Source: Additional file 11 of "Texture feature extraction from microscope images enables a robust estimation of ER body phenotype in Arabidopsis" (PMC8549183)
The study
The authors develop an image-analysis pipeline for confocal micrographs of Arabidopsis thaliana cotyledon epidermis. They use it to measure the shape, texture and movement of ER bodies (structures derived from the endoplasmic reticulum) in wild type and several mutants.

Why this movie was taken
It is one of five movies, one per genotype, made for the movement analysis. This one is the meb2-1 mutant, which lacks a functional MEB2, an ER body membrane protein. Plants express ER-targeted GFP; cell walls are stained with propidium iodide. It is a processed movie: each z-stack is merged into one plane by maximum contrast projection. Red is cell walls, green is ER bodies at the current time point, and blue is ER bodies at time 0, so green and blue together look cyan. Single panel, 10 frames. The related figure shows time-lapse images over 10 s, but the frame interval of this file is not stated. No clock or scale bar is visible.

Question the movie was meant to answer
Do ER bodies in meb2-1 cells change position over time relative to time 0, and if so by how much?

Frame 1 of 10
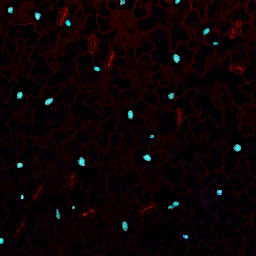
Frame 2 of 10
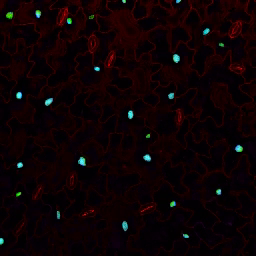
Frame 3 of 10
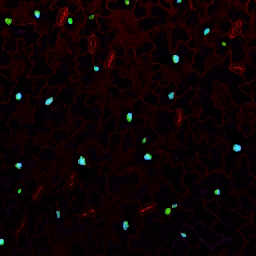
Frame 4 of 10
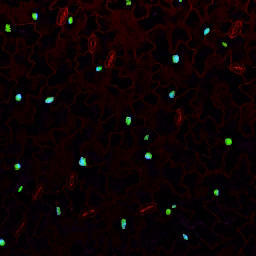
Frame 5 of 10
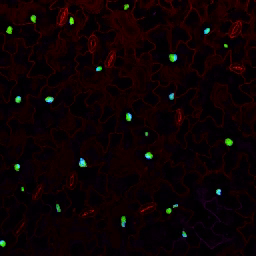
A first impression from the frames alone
Large bodies are so sparse, rounded and evenly spread that many could be one-per-cell structures: nuclei, or clusters of ER bodies. Seen: about 26 compact GFP objects, mostly single, the large ones roughly 40-50% as long as a stoma. Their interiors are mottled and no rod shapes are resolved. Known: ER bodies are slender rods, usually many per epidermal cell, and meb1 meb2 plants were reported to have normal ones. Inference: a near one-per-cell pattern at this size would also fit nuclei with ER-GFP at the envelope, fused or clustered ER bodies, or a sample or file mix-up. Round solid outlines argue somewhat against a simple envelope ring, though projection and thresholding could fill one. This matters because every movement measurement depends on what is being tracked.

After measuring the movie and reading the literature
A few big clumps replace many ER rods
In the one movie of this plant mutant, a few large rounded blobs appear where other plants show many small rods; they look more like enlarged or clustered rods than cell nuclei, but no marker was used to prove it.

The tests that would decide what these bodies are (an ER body marker, a nuclear label, raw stacks, genotyping) cannot be run from these files.

The first reader's description holds. In 10 of 10 frames of the single meb2-1 movie there are only 25-28 compact GFP objects, most large and rounded. Measured the same relative way, 19.3 of 26.5 objects per frame are 25 px or larger, against 4.8 of 170 in wild type, 4.7 of 145 in leb-1 bglu21-1, 5.7 of 226 in meb1-1 and 12.2 of 129 in meb1-1 meb2-1. Wild type does contain bigger merged clusters, up to 87 px on average.

The 'evenly spread, one per cell' part is weaker. Large bodies are spaced more widely than chance in every frame, but with all bodies included five of ten frames lose significance, and other genotypes also show ratios above one. Most rough cell segments hold no body, though the segmentation is poor.

Nuclei are unlikely rather than excluded. The big bodies are solid, with centres about 11% brighter than near the edge, and some are lobed or elongated. That ring test had no measured positive control. The double mutant, also lacking MEB2, has some large bodies among many small ones. Enlarged, clustered or fused ER bodies fit best; fusion itself was not seen, and one pair that appears to separate may only overlap in projection.

The source paper already reports this. Table 1 calls meb2-1 and meb1-1 meb2-1 'Round, aggregate, and less movement', the Results repeat it, and Figs 3 and 5A show large blobs. Additional file 8 plots larger meb2 area and radius, although nai1-1, without ER bodies, has a similar area box. The paper notes its conflict with earlier work (review). Similar shapes are known in ermo3 and with truncated NAI2.

Left over: meb2-1 is the sparsest movie and more extreme than the double mutant, while the text mentions sparseness for meb1-1 and the double mutant. Comparing displacement of clumps with that of single rods may confound the reduced-movement result; that is inference and was not tested. With one field per genotype, and some meb2 cells in Fig. 3 showing ordinary rods, neither point is established. The finding is real and already in the source paper.

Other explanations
Nuclei, about 8%. For: size, single occurrence, rounded shape. Against: solid rather than ringed, brightest objects in the field, wide size range, lobed and elongated outlines. The ring test is limited: no positive-control ratio was computed (hollow dim structures in meb1-1 were only viewed), and 256-px contrast projection could fill a ring; a GFP-filled nucleus is not excluded. || Sample, seed-line or file mix-up, or a second mutation (for example an ermo3-like ER-aggregate mutant), about 9%. For: earlier work found normal meb1 meb2 bodies, the field is extreme, ermo3 makes large ER aggregates. Against: the double mutant and the image-level statistics go in the same direction. Not testable here. || Projection, threshold or display artefact, about 3%. Against: the same pipeline leaves small rods in the other genotypes and a x10 stretch of frame 6 shows no hidden rods; raw stacks were not available.

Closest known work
Nearest: PMC8549183 (opened, source): same mutant, same round and aggregated phenotype; only per-field counts and spacing are added here. PMC3947992 (passages opened): review stating that meb1 meb2 ER bodies are comparable in number and shape to wild type, the opposite. PMC3498303 (passages opened): ermo3, huge ER aggregates in cells that make ER bodies; similar look, different gene, mixed organelles inside. PMC10279885 (passages opened): NAI2 without its EFE domain gives enlarged, rounded ER bodies in N. benthamiana; similar shape, different cause and system.

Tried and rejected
First cross-movie script required green above red by a margin with an absolute threshold; it discarded dim wild-type bodies and crashed, so per-movie relative thresholds were used. Watershed cell counts were rejected as evidence for one-per-cell. Even spacing was tried and is not specific to meb2-1. Matching Fig. 5A meb2 panels to the movie by eye did not settle whether they are the same field. The (173,205) pair was considered as fusion or splitting and rejected as proof, since projection overlap fits too. Speed was not used against nuclei because the file's frame interval is unknown.

